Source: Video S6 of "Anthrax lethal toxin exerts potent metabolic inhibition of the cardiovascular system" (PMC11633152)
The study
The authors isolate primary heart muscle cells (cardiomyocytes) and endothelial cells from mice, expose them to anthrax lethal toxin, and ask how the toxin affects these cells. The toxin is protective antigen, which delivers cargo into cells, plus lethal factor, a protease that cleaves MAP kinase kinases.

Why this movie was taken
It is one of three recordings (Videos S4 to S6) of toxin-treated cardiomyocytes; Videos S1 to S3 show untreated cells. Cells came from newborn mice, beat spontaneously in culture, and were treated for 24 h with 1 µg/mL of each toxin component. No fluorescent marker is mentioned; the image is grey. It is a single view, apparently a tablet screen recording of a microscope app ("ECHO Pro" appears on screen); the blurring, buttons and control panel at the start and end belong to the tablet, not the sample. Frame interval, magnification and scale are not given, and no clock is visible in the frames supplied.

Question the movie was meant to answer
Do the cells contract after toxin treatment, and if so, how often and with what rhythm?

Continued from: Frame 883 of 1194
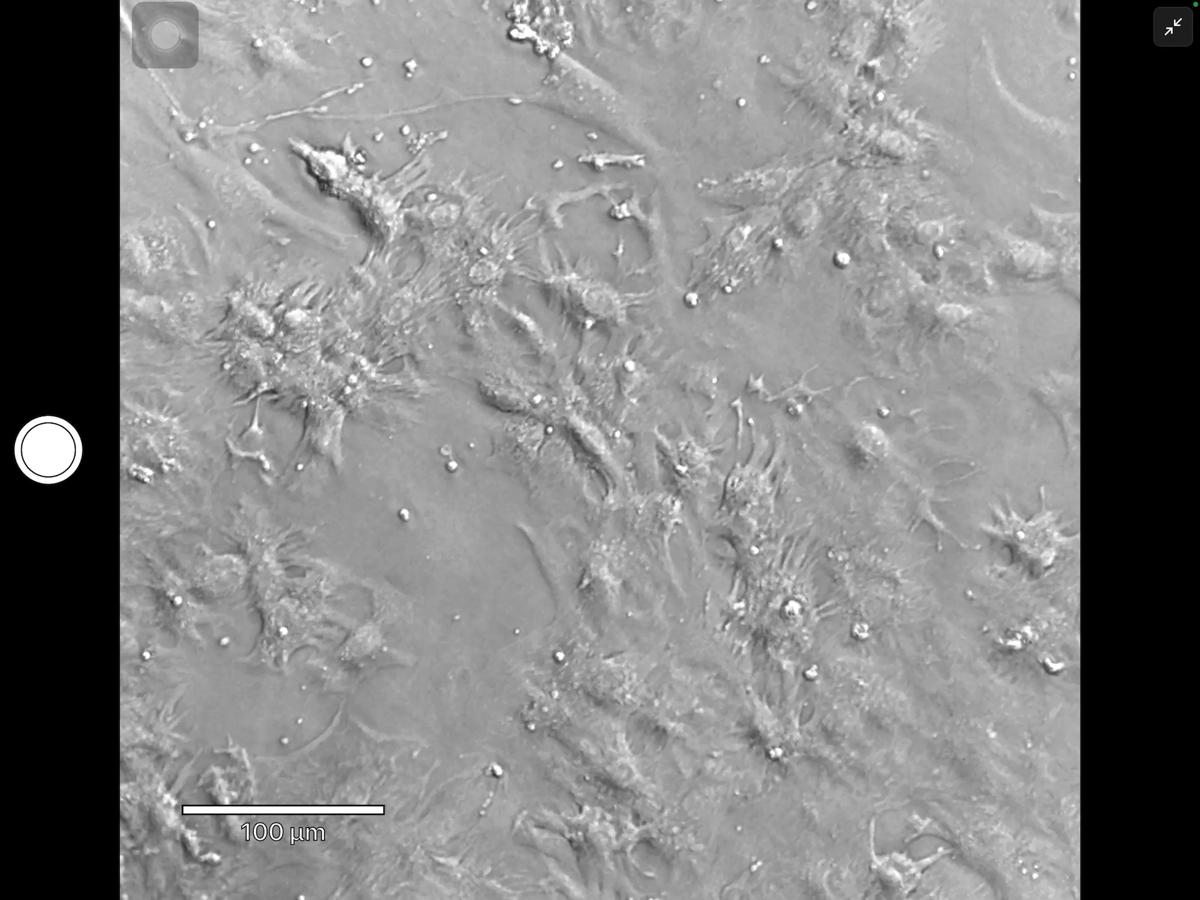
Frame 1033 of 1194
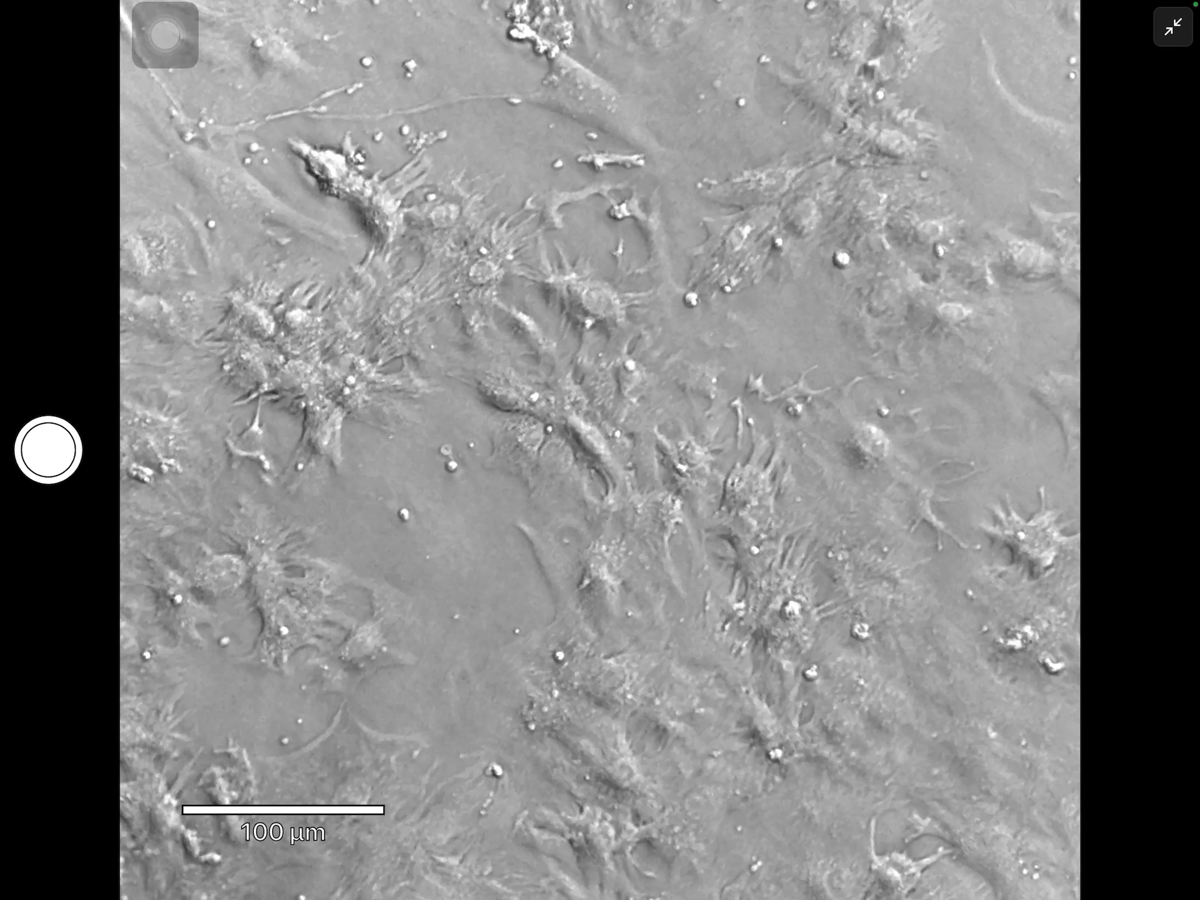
The cardiomyocytes beat on in unison, about fourteen times more, and the next contraction is rising as the interval ends. The rhythm stays even, with successive beats close to ten frames apart. The large ridged group still pulls inward from both sides, and the thick cells and spread groups on either side of the smooth area move within a frame or two of it.

No travelling front can be followed across the field. Normal conduction through coupled neonatal cells would cross half a millimetre in a few milliseconds, much less than one frame, so the near-simultaneous motion is what intact coupling predicts and the site of the pacemaker cannot be located. It may lie outside the view. The smooth cells between groups do not shorten themselves, which fits fibroblasts or other non-muscle cells that may carry current passively.

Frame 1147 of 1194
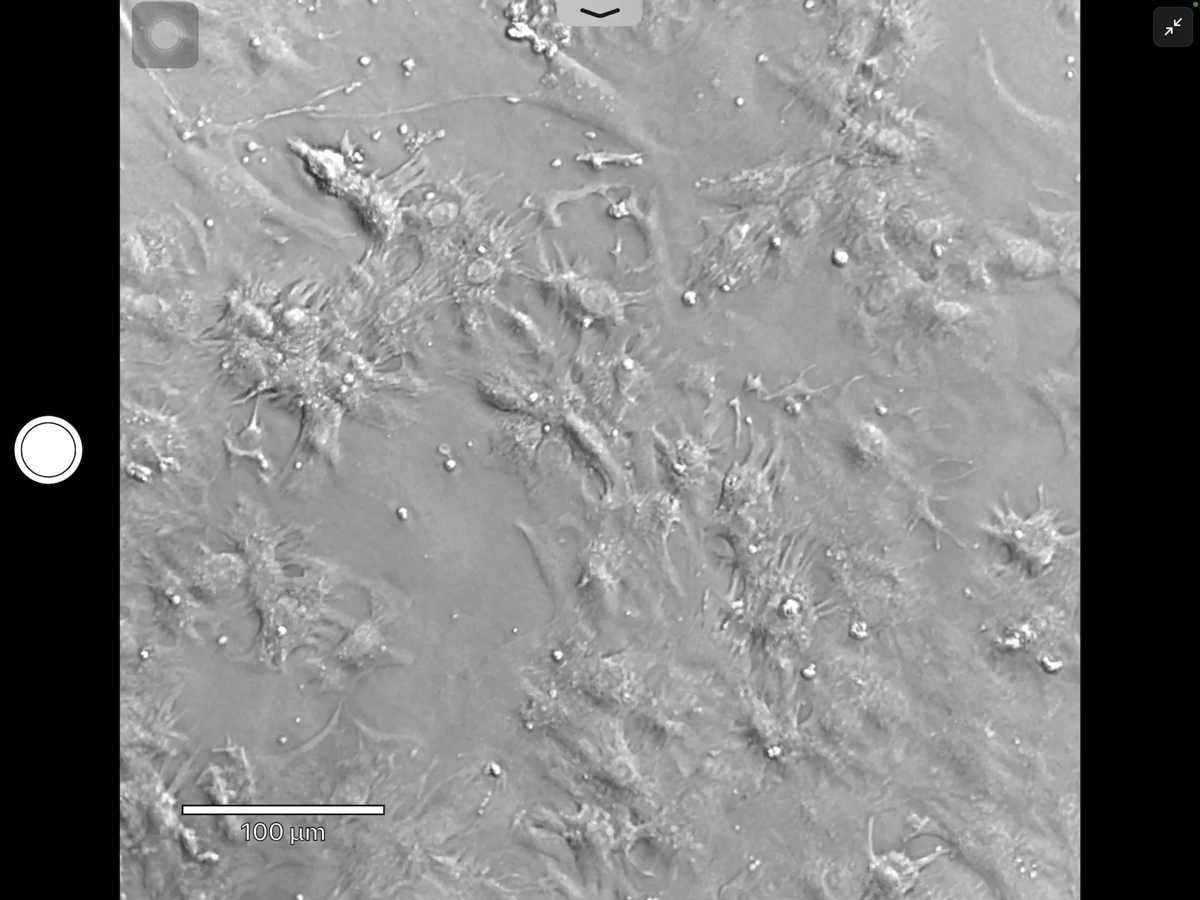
The cardiomyocytes are still beating in unison as the clear view closes, with about eleven more beats, and at the end they are caught shortened. The rhythm has slowed only slightly, from just under ten frames between beats at the start of the run to a little over ten here. One beat near frame 1118 seems to last about twice as long and is followed by a longer gap. It coincides with the tablet being touched, when the image also shifts, so uneven frame timing is a likelier cause than a cardiac pause.

Smooth oval outlines, probably nuclei, remain visible in spread cells beside the ridged group, not visibly shrunken or broken up. Together with the beating, this shows that many cells here are alive and excitable after 24 h of toxin. The long silence before the run then needs an explanation in what starts the rhythm, such as pacemaker currents or spontaneous calcium release, and not in loss of contraction.

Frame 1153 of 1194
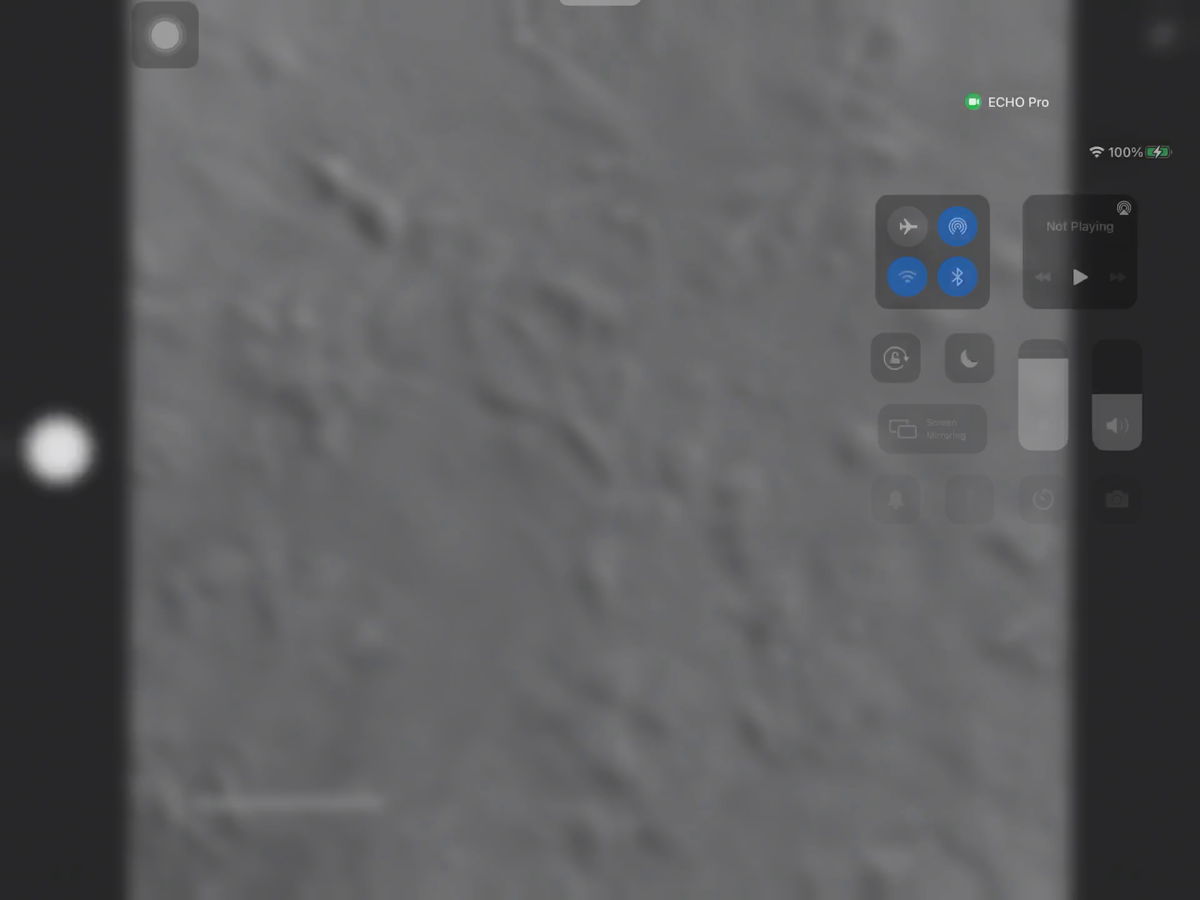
The cardiomyocytes are in mid-beat at the last moment they can be resolved: the groups that shortened just before are still drawn in, and the relaxation that should follow is lost as the tablet's control panel blurs and dims the view. The fading cell outlines do not mean detachment or death. The coarse shading of the thick cells keeps its place, which argues against gross rounding up or peeling away, but shortening by a micrometre or two would now be hidden.

The evidence about rhythm ends here, with the cells still in their regular run and no sign that it was about to stop. A longer recording would be needed to learn whether such runs last or give way again to silence, which is central to calling the rhythm intermittent.

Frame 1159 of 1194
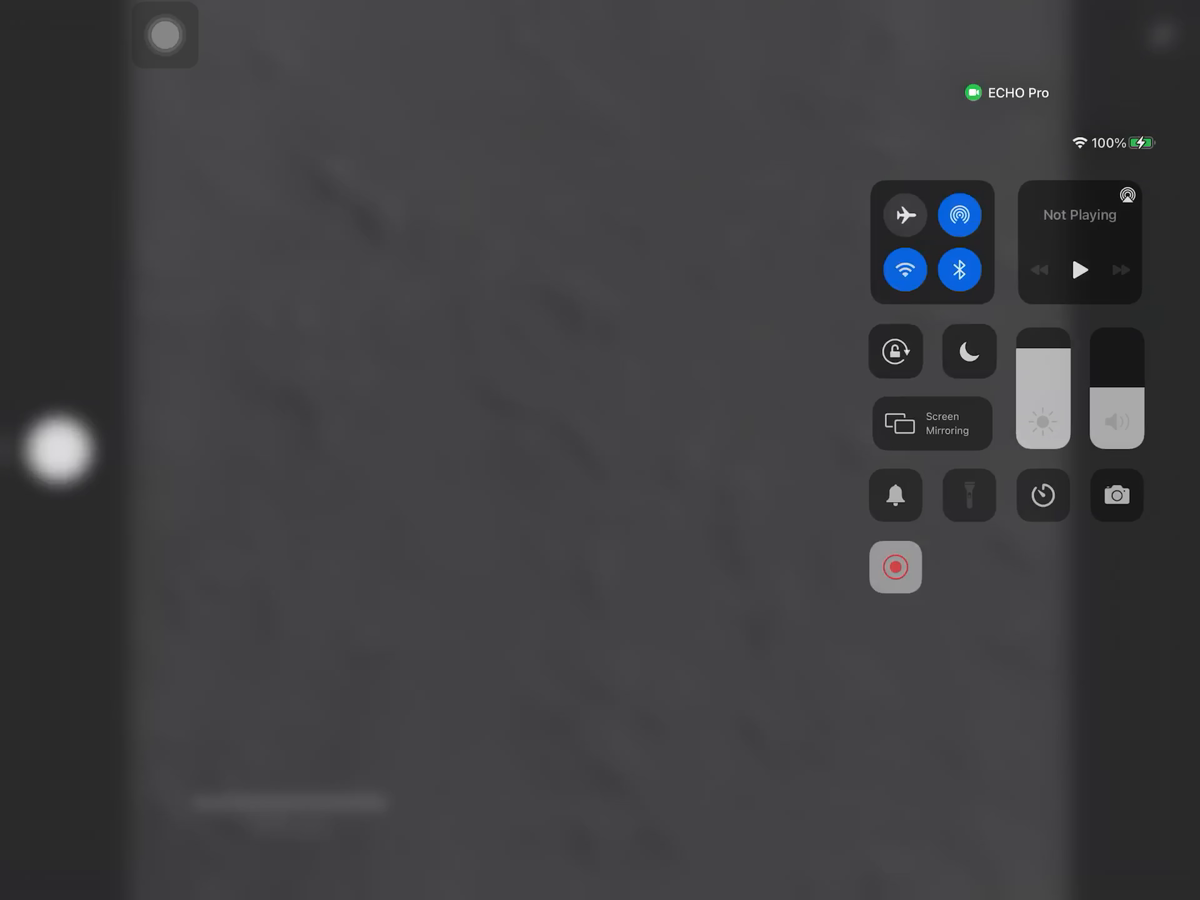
The cardiomyocytes give no readable information about contraction or collapse here. The vague shading of the thick cells stays in place while it remains visible, then fades evenly as the tablet's panel darkens the view, so this is not cell death or detachment. A beat would be hidden, so the rhythm may or may not have continued.

The conclusion rests on the clear stretch: attached cells that were silent apart from single-cell twitches, beat together twice in isolation, and then entered a steady run. That stretch samples only the end of a 24 h exposure. In other cell types, lethal factor cleaves MAP kinase kinases within a few hours, leaving ample time for slower changes in gene expression, ion channels or calcium handling. This movie cannot tell whether unstable pacemaking appeared early or late, or whether it was there before the toxin.

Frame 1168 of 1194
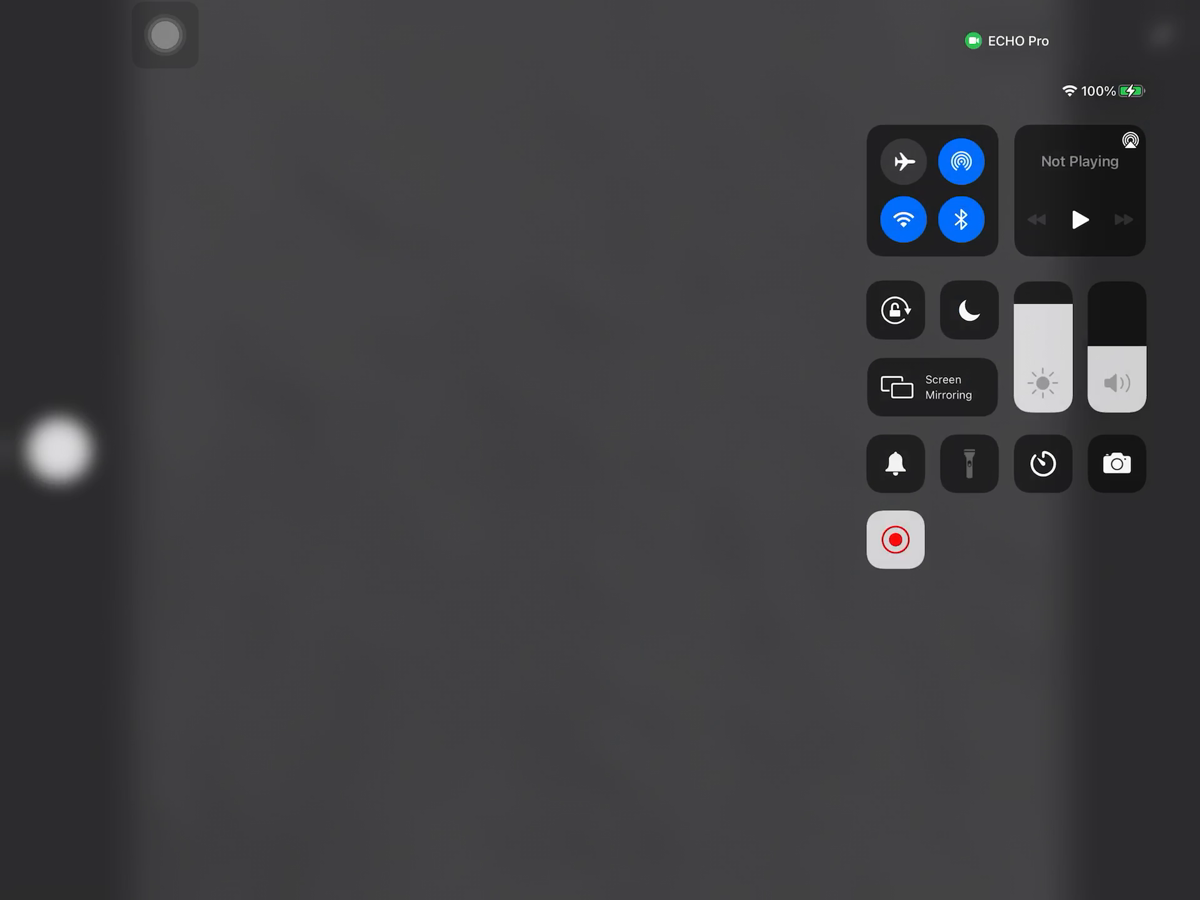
The cardiomyocytes can no longer be assessed: only a faint trace of the thick cells' shading remains in place under the tablet's blur. The scale bar, which is not part of the culture, vanishes with the detail, so the loss is not detachment or death. Whether the cells beat here is unknown.

The answer stays where the clear stretch left it: cells able to contract together after 24 h of toxin, but with a long silence and an irregular start to their rhythm. That pattern places the likely weakness in starting beats more than in making force. Calcium imaging during electrical pacing would help: if paced cells follow every stimulus, pacemaking is at fault, whereas stray calcium waves between stimuli would point to leaking sarcoplasmic reticulum.

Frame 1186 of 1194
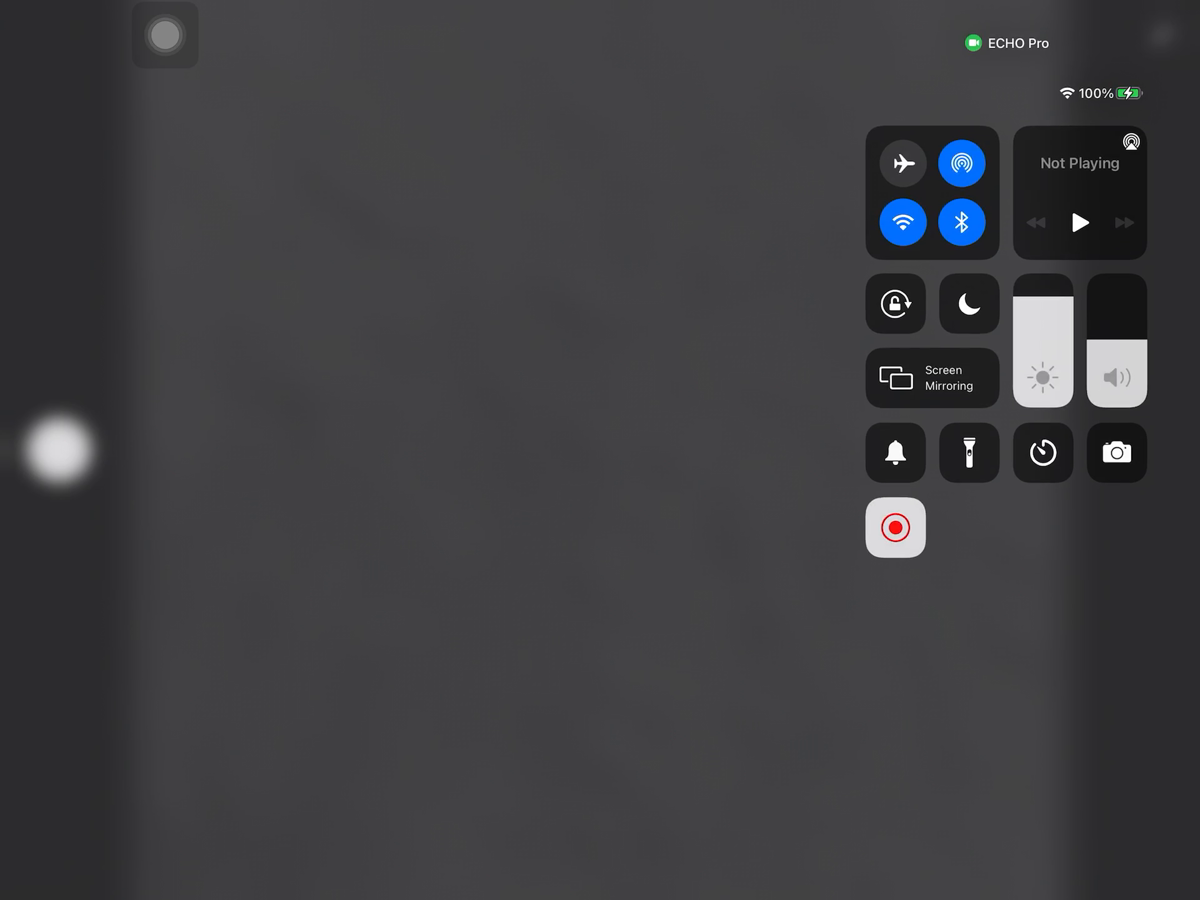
The cardiomyocytes give no new information about contraction as the recording closes. Only the faintest shading of the culture survives the tablet's blur, and it stays the same throughout; it is far too coarse to show a beat, so its steadiness is not evidence of arrest.

The movie's answer comes from the clear stretch. After 24 h of lethal toxin the cells were attached and able to contract: first scattered twitches in single cells, then two isolated shared beats, then a regular run that lasted as long as the cells could be seen. Timing was irregular over the recording as a whole, although steady within the run. Pacemaking or calcium release made unstable downstream of MAP kinase kinase cleavage would fit, but light, temperature or handling at the start of filming could also have started the run. One field without a recording before treatment cannot separate these.

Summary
Neonatal cardiomyocytes normally pace themselves: depolarisation admits calcium, the sarcoplasmic reticulum releases more, myofilaments shorten, and calcium removal lets them relax. Gap junctions can synchronise touching cells. From other work, lethal factor cleaves MAP kinase kinases, so any effect on beating is probably indirect.

The tablet overlay hid the culture until about frame 79. At first the cells had no shared beat, but single cells twitched independently: more than thirty local contractions of about 0.5 to 1.5 µm appeared between frames 103 and 377. Groups across the field then shortened together at about frame 381 and again at 463, returning to rest each time. From about frame 532 they beat in unison every ten frames or so, about 60 times, until the overlay hid them again after frame 1149. The large ridged group moved most, pulling inward by 1 to 2 µm. During the run the cells did not lengthen fully between beats. The smooth areas and a lone rounded cell did not move measurably. Cells stayed attached and spread throughout.

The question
Answered for this field: the cells do contract after 24 h of toxin. The rhythm is irregular over the whole recording (silence, intervals of about 82 and 70 frames, then a run at ten) but regular within the run, slowing only from about 9.7 to 10.4 frames per beat. Near 30 frames per second that would be about three beats a second; the true rate is not given, and frame timing looks uneven around frames 180 to 330 and when the tablet is touched near 1118. Frames 381, 463, 583 and 1035 show shortened cells; 433 shows rest. The untreated Videos S1 to S3 beat from their first clear frames, at about 14 to 17 frames per beat once steady. Treated Videos S4 and S5 also begin without a sustained shared beat and start a steady run later, around frames 520 and 420. So what sets the treated cells apart is the delayed, irregular start, not a slow beat once running. Frames 1 to 67 and 1153 to 1186 are uninformative. Few fields, and no recording of the same cells before treatment, mean that the toxin's role is supported but not proven here.

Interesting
1. The cells begin silent and start beating during filming, in all three treated recordings. Light, warming or handling may start them, or their pacemaking may be intermittent. Confidence is high for the pattern, low for the cause. Longer recordings under constant temperature, with dim and bright light and treated and untreated dishes alternated, would test it.

2. Asynchronous single-cell twitches precede the shared beats and become rarer once these begin. Spontaneous calcium release may cause them and sometimes trigger an action potential. Confidence is high that the twitches occur, moderate for calcium release and low for triggering. Calcium and voltage imaging together, with ryanodine-receptor block, would separate this from independent pacemaking.

3. Groups separated by smooth gaps beat within a frame or two of each other. Thin cells, perhaps fibroblasts, may carry current between them, or cardiomyocytes may connect outside the view. Confidence is high for the synchrony and low for the route. Connexin-43, vimentin and troponin staining with fast voltage imaging would test it.

4. Residual shortening builds over the first few beats of the run and then persists. This could be slow calcium removal, which the toxin is reported to cause in isolated adult cells through slower relengthening (PMC2954163 reports the mechanical change), or simply fast pacing. Confidence is moderate for the effect and low for the cause. Pacing treated and untreated cells at matched rates would tell.

